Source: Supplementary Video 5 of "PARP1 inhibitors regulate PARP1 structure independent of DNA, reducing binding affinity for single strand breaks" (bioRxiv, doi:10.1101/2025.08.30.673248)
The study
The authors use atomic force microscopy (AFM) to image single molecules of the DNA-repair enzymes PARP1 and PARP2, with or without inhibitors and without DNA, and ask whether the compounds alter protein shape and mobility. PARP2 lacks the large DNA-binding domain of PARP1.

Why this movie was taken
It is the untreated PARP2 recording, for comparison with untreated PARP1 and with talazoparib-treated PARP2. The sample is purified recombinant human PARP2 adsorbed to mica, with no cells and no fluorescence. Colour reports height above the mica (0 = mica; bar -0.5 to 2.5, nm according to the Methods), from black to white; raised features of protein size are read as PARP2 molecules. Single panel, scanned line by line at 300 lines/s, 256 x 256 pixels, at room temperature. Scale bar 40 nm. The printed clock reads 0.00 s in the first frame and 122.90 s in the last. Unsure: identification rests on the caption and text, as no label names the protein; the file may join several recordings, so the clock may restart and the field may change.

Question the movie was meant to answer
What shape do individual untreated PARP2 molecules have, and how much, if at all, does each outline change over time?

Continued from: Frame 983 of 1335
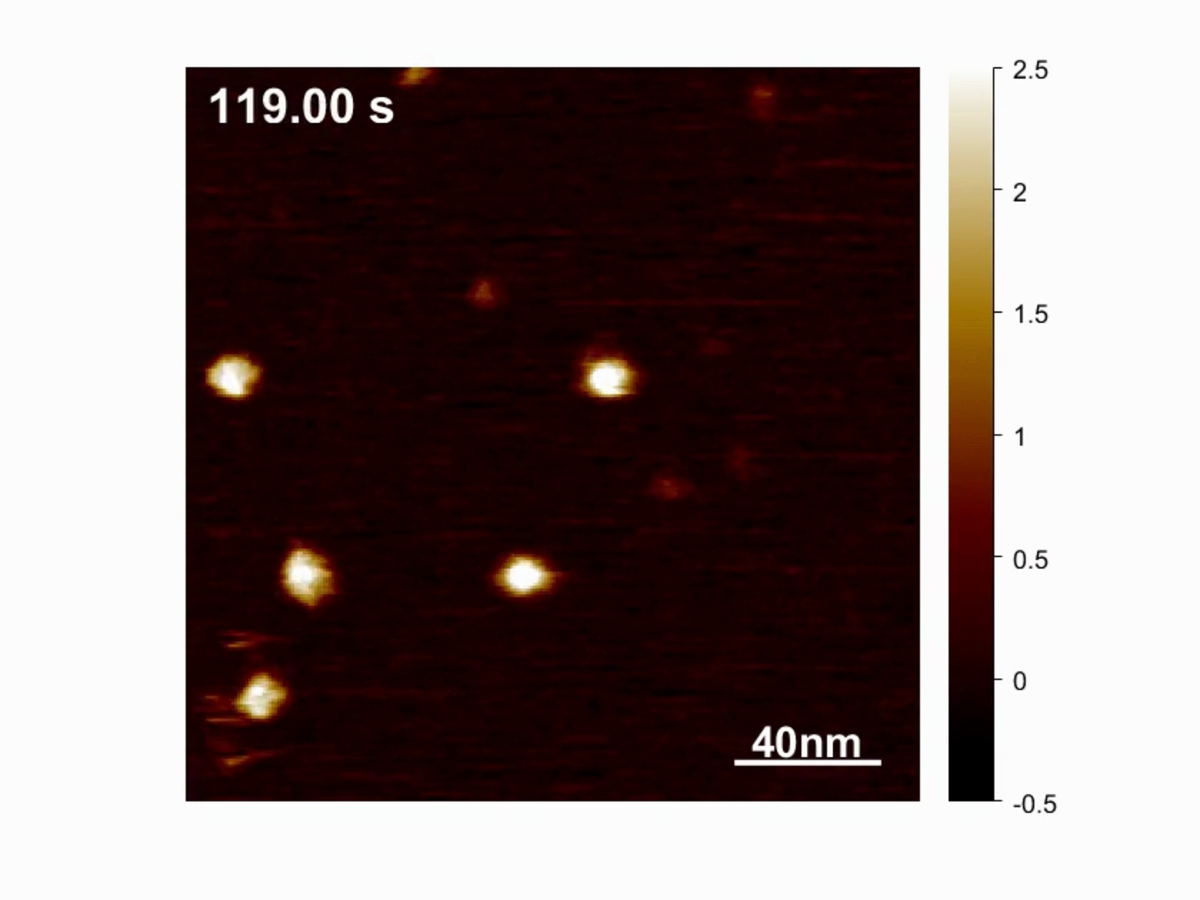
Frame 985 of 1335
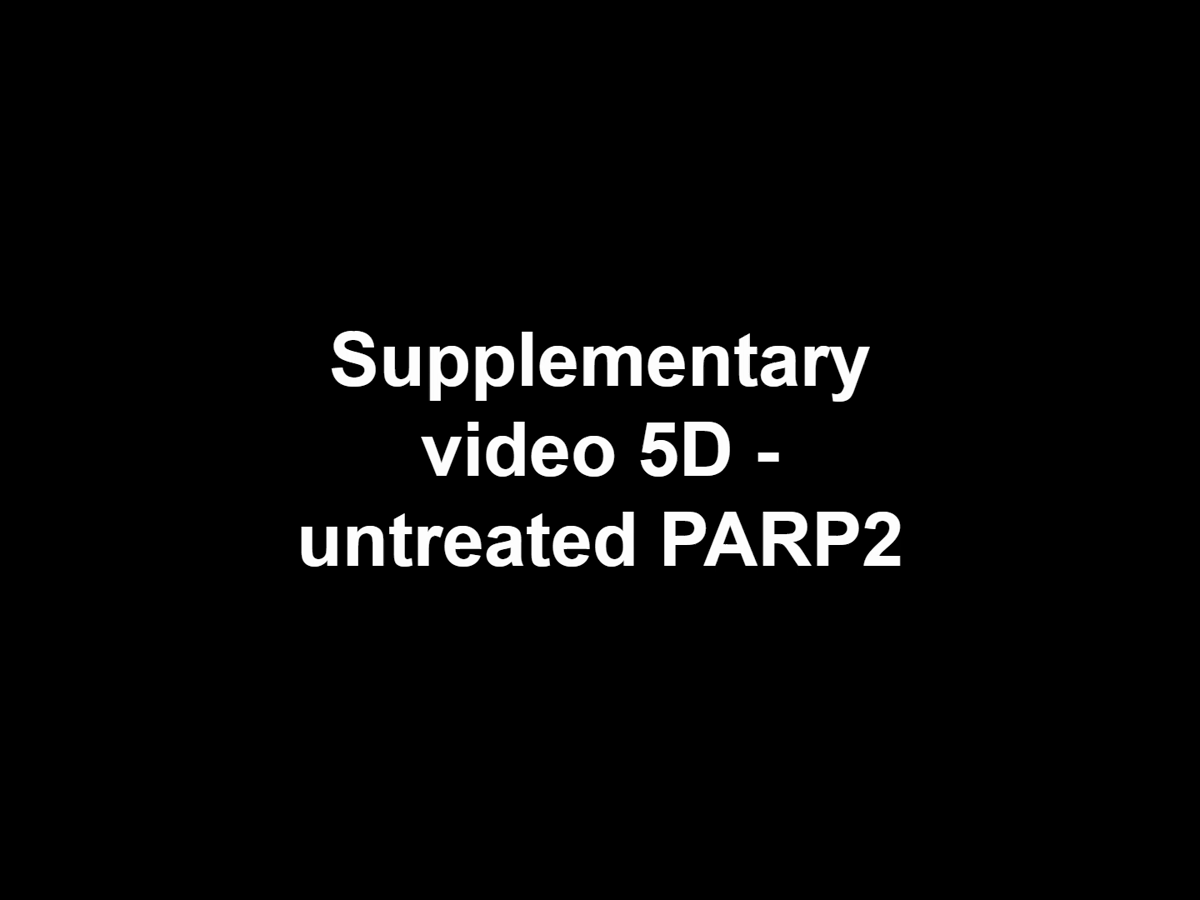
No PARP2 event can be read here: recording 5C stops at 119.00 s, and a title card announces 5D, also untreated PARP2. The molecules vanish because the recording changes, not because they desorb.

Across 5C, five of the six PARP2 molecules stayed anchored and compact for two minutes, with outlines that changed by a few nanometres and often recovered, much as in 5B. The sixth slid, met smaller particles, and reached and briefly clung to the lower-central molecule before leaving it, so grip on the mica varies more between molecules than overall fold does. Its stretched outlines came while it was moving or touching other material, so they are weak evidence for domain opening.

Because 5B and 5C probably show the same anchored molecules, they amount to one long observation that fits folded, probably autoinhibited PARP2 without DNA. The 5D molecules must be followed afresh; an anchored molecule that opens and closes in place would be the clearest challenge to this picture.

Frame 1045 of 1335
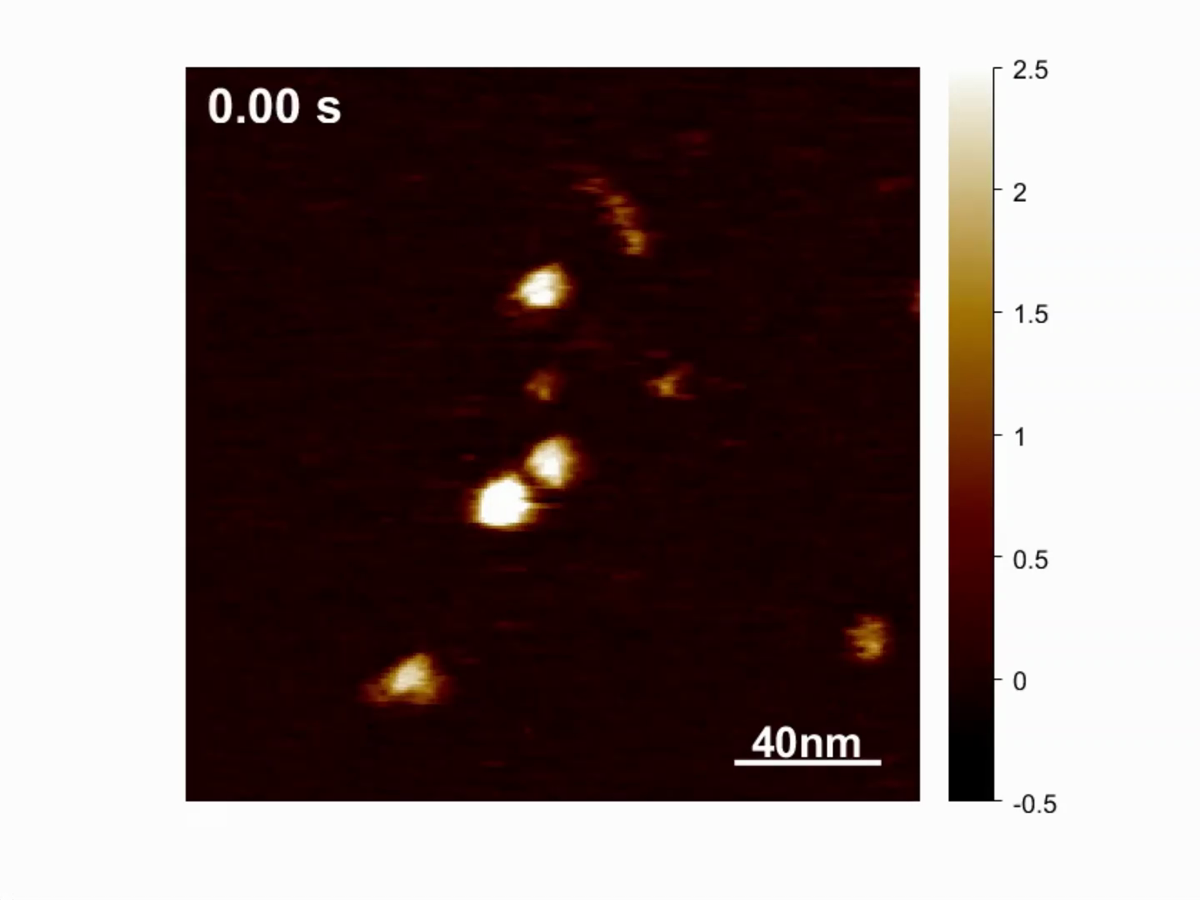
PARP2 again adsorbs mainly as compact globules in recording 5D, whose clock is back at 0.00 s. Four proteins rise above about 2 nm: three are roughly 13 to 17 nm across, and the lower-left one has a tall core with a lower skirt, about 20 nm wide in all. That skirt could be a domain lying flat, an attached fragment or smearing.

Two of the compact molecules sit side by side, their centres about 17 nm apart and their edges almost touching. They could be associated, but chance neighbours broadened by the tip would look the same; keeping a fixed spacing would not prove binding, whereas moving together might support it. The taller one saturates the scale, so its top cannot be read.

Near the upper molecule, a low, broken arc about 20 nm long could be an extended PARP2 chain. Given the earlier hopping, a protein dragged or moving during scanning is at least as likely. Three smaller particles, about 1 to 1.5 nm high, may be fragments or flatter-lying protein. One frame cannot show mobility.

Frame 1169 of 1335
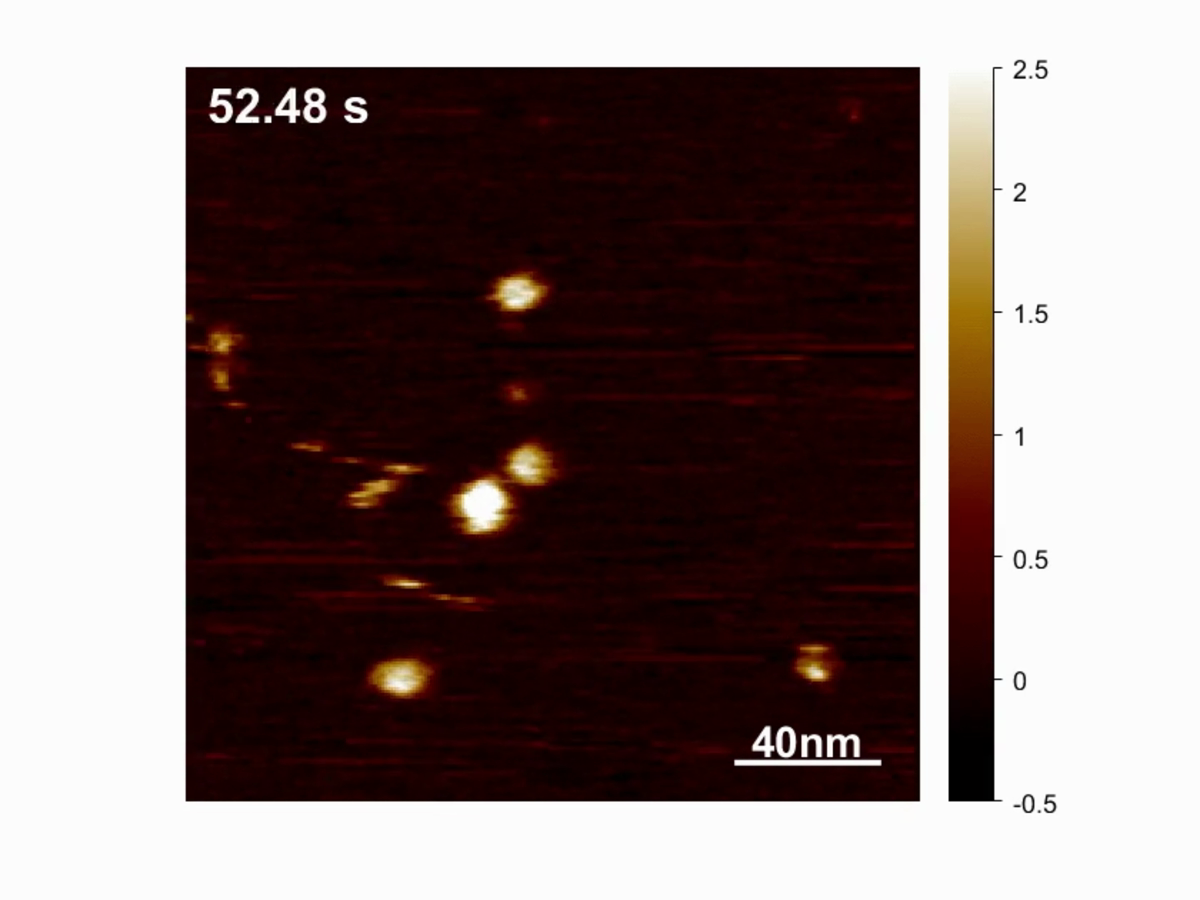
The anchored PARP2 molecules stay compact while weakly held protein comes off, moves and touches them. The lower-left molecule has lost its skirt by 1.28 s, and a separate particle about 1.3 nm high now sits some 24 nm beyond that side, so the skirt was probably an attached fragment that came away. It remains a compact oval, tilted until 43.52 s and lying flatter at 52.48 s. The taller of the paired molecules carries a low side projection of several nanometres at 17.92 s only; from 19.20 s to about 38 s a low particle rests roughly 32 nm out on that same side. A passing particle therefore explains the projection better than a domain swinging out and back. All read lower at 7.68 and 26.88 s and recover, again suggesting tip force.

The pair keeps its roughly 16 to 17 nm spacing while drifting about 6 nm with the upper molecule, which does not reveal binding. The low particle between them also keeps its place, so it is firmly adsorbed. By contrast, the arc has broken into separate particles by 1.28 s, and from about 46 to 54 s stepped streaks appear on both sides of the pair, probably proteins hopping during each scan. That makes the arc's reading as an opened chain less likely.

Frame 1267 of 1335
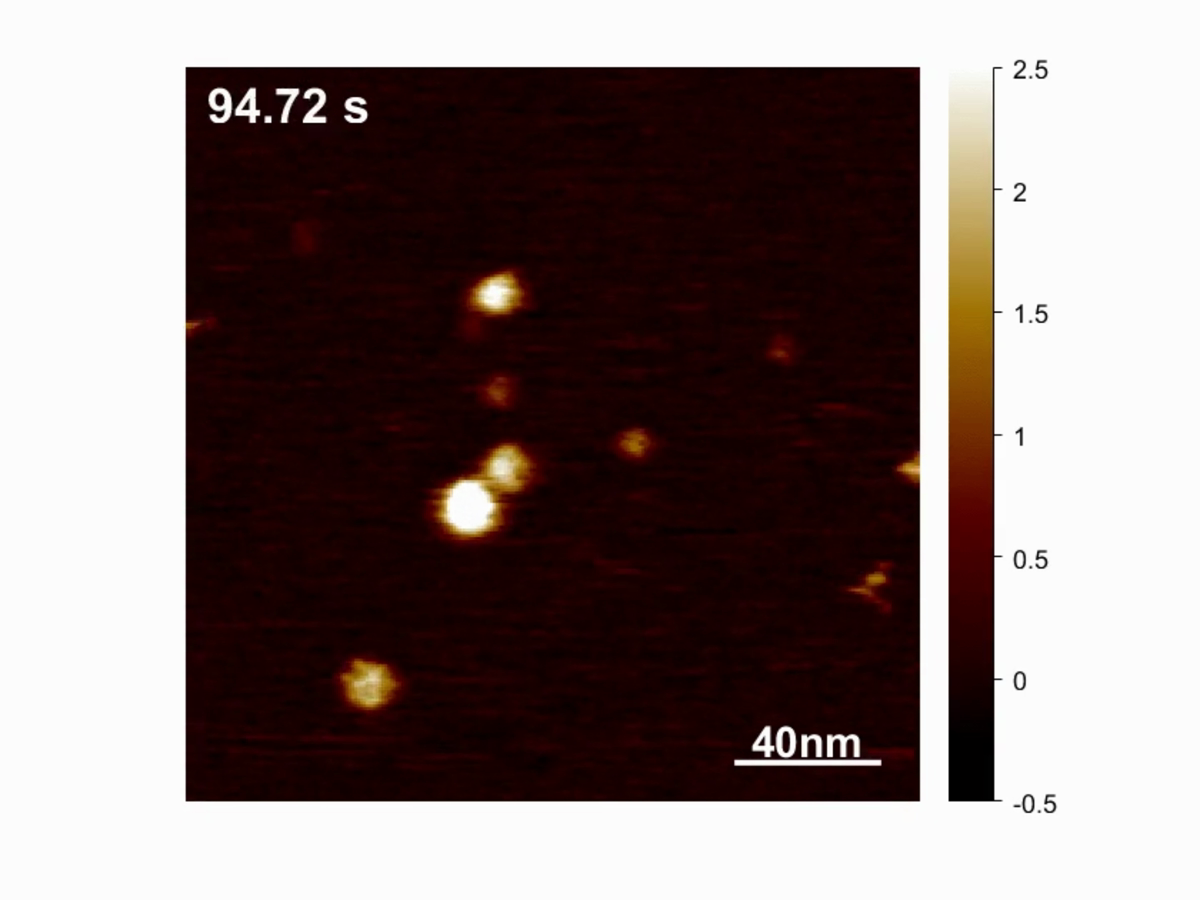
The anchored PARP2 molecules remain compact, changing outline without opening. The taller paired molecule becomes a tilted oval by 74.24 s, still tilted at 80.64 s, then is broad and finally nearly round. The lower-left one alternates between oval and rounder forms; it ends lower while the upper and taller paired molecules stay high, so tip force alone does not explain its change. Rocking or domain jostling on the mica fits both.

At 88.32 s a low, ragged extension reaches about 12 nm from the pair's right side. It is there for one scan, with a low particle some 50 nm to the right one scan before and another about 44 nm away one scan after, so a passing particle is the likeliest cause rather than a flexible segment. The pair's spacing stays within about 2 nm, which still does not show binding.

The lower-right protein hops to the field edge, is out of view at 80.64 s, and something similar reappears there at 81.92 to 83.20 s. A particle about 1 nm high works its way toward the pair in hops, from about 68 nm away at 69.12 s to roughly 35 nm at 80.64 s, and then keeps that place, whereas others come and go. If it is one particle, it found a stronger site. Weak grip, rather than unfolding, probably explains this mobility.

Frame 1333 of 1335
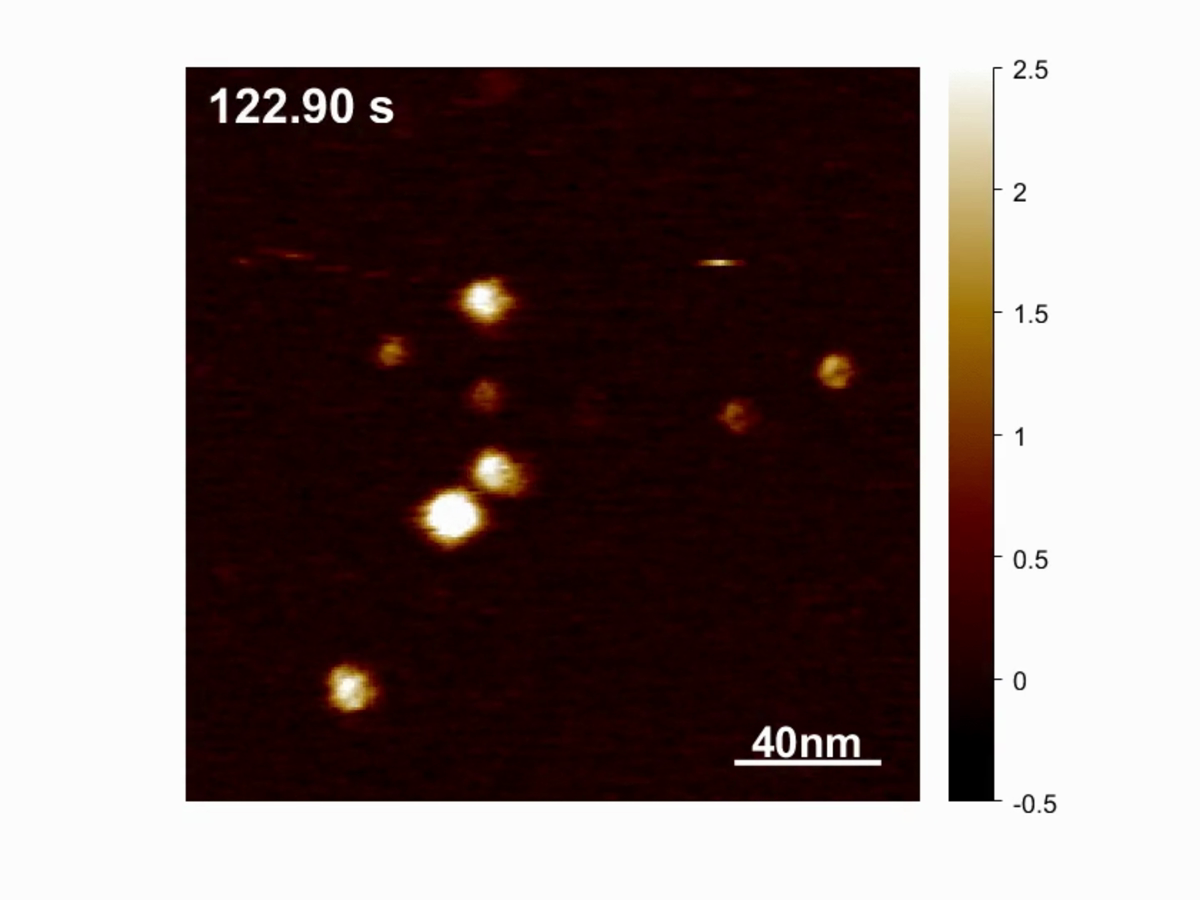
Untreated PARP2 ends 5D as it began, folded and anchored: the four tall molecules drift together by about 3 to 5 nm, and the pair stays within about 2 nm of its usual spacing. The taller paired molecule passes from round to oval to tilted and back to round, so its tilts are passing states. Its partner shows a lower-right shoulder at 117.80 s and still at 122.90 s, perhaps a domain shift or rocking, with no later frame to show recovery.

Weakly held protein keeps exchanging. The particle right of the pair stays until 111.40 s, has shifted at 112.60 s and is gone by 113.90 s, so its grip was only temporary, while another holds its place near the right edge from about 107.50 s.

Across two sets of molecules, those of 5B and 5C and those of 5D, anchored PARP2 is compact, with outlines changing by a few nanometres and no proven opening. That fits an autoinhibited enzyme without DNA, although rocking and tip effects cannot be excluded, and the saturated height scale hides the tallest tops.

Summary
PARP2 uses its WGR domain to sense broken DNA. From other work, DNA binding reorganises a regulatory helical region that otherwise blocks NAD+ (PMC8190142), and in solution full-length PARP2 is a monomer of separate domains on flexible linkers (PMC5052650). Without DNA or NAD+, movement here reflects flexibility, mica contact and the tip, not catalysis.

In 5B (0–124.20 s), five molecules stayed anchored and compact. The upper-left one swung round at 15–20 s and lost about a third of its volume between 29.44 and 30.72 s. In 5C (0–119.00 s), five anchored molecules only fluctuated, apart from brief contacts. A sixth wandered from about 25 s and reached the lower-central molecule, against which it probably lodged at 62.72–66.56 s. In 5D (0–122.90 s), four tall molecules, two side by side, kept their places. Weakly held protein hopped throughout and touched anchored molecules for one to a few scans.

The anchored molecules in 5B and 5C form nearly the same constellation, matching within about 7 nm, so they are probably the same molecules revisited. The notes therefore rest on about ten tall molecules. The file also holds an earlier recording, 5A (0–96 s), of a different field. There, outlines are often triangular or notched, and one molecule gains a second lobe at about 19 s, going from roughly 120 to 230 nm² and keeping it to the end.

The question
The movie answers this partly. Anchored untreated PARP2 is a compact, round-to-oval or triangular globule, roughly 12–19 nm wide after tip broadening and mostly 2 nm or more high (frames 349, 565, 983, 1333). From scan to scan the outline changes by a few nanometres, mostly reversibly; in 5B after the loss, footprints vary by about 7–11%. The clearest change of form within one molecule is the upper-left one's swing and bend at 15–20 s in 5B. Larger enlargements mostly coincide with a mobile particle arriving and leaving. No lasting extended chain appears; 5A's persistent two-lobed outline could be a second molecule docking or, less likely given the doubled area, domains opening.

The cause of the small changes remains unclear: domain motion, rocking, scan noise and tip force look alike, and heights above 2.5 nm saturate. Outlined the same way, median circularity was about 0.86 for untreated PARP2, 0.85 with talazoparib and 0.77 for untreated PARP1. That suggests PARP2 is already compact and talazoparib changes its shape little, but molecules are few and scan sizes differ.

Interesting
1. Mobile protein repeatedly touches anchored PARP2: the upper-right molecule in 5B (98.56 s), the upper-left (2.56–5.12 s) and lower-central (62.72–66.56 s) molecules in 5C. Footprints grow and then return as the visitor leaves. I am fairly confident of contact, but not of specific binding, since the lower-central one is touched on three sides. Faster scanning at lower force, and a scan with an unrelated protein added, would test this.

2. The upper-left molecule in 5B loses a lobe within one scan and does not regain it. It could be a dimer separating or a fragment detaching; I am moderately sure that material left. Mass photometry at the imaging concentration, plus volume comparison with a monomer standard, would show whether dimers occur. The 5D pair may be only neighbours.

3. Particles 0.5–1.5 nm high recur, some staying put and others hopping, and joined to taller molecules they mimic extended shapes (5C at 47.36 s, 5D at 0.00 s). They could be proteolytic fragments, flattened PARP2 or contaminants; I am unsure which. A protein gel and mass spectrometry of the sample, with a buffer-only scan, would help.

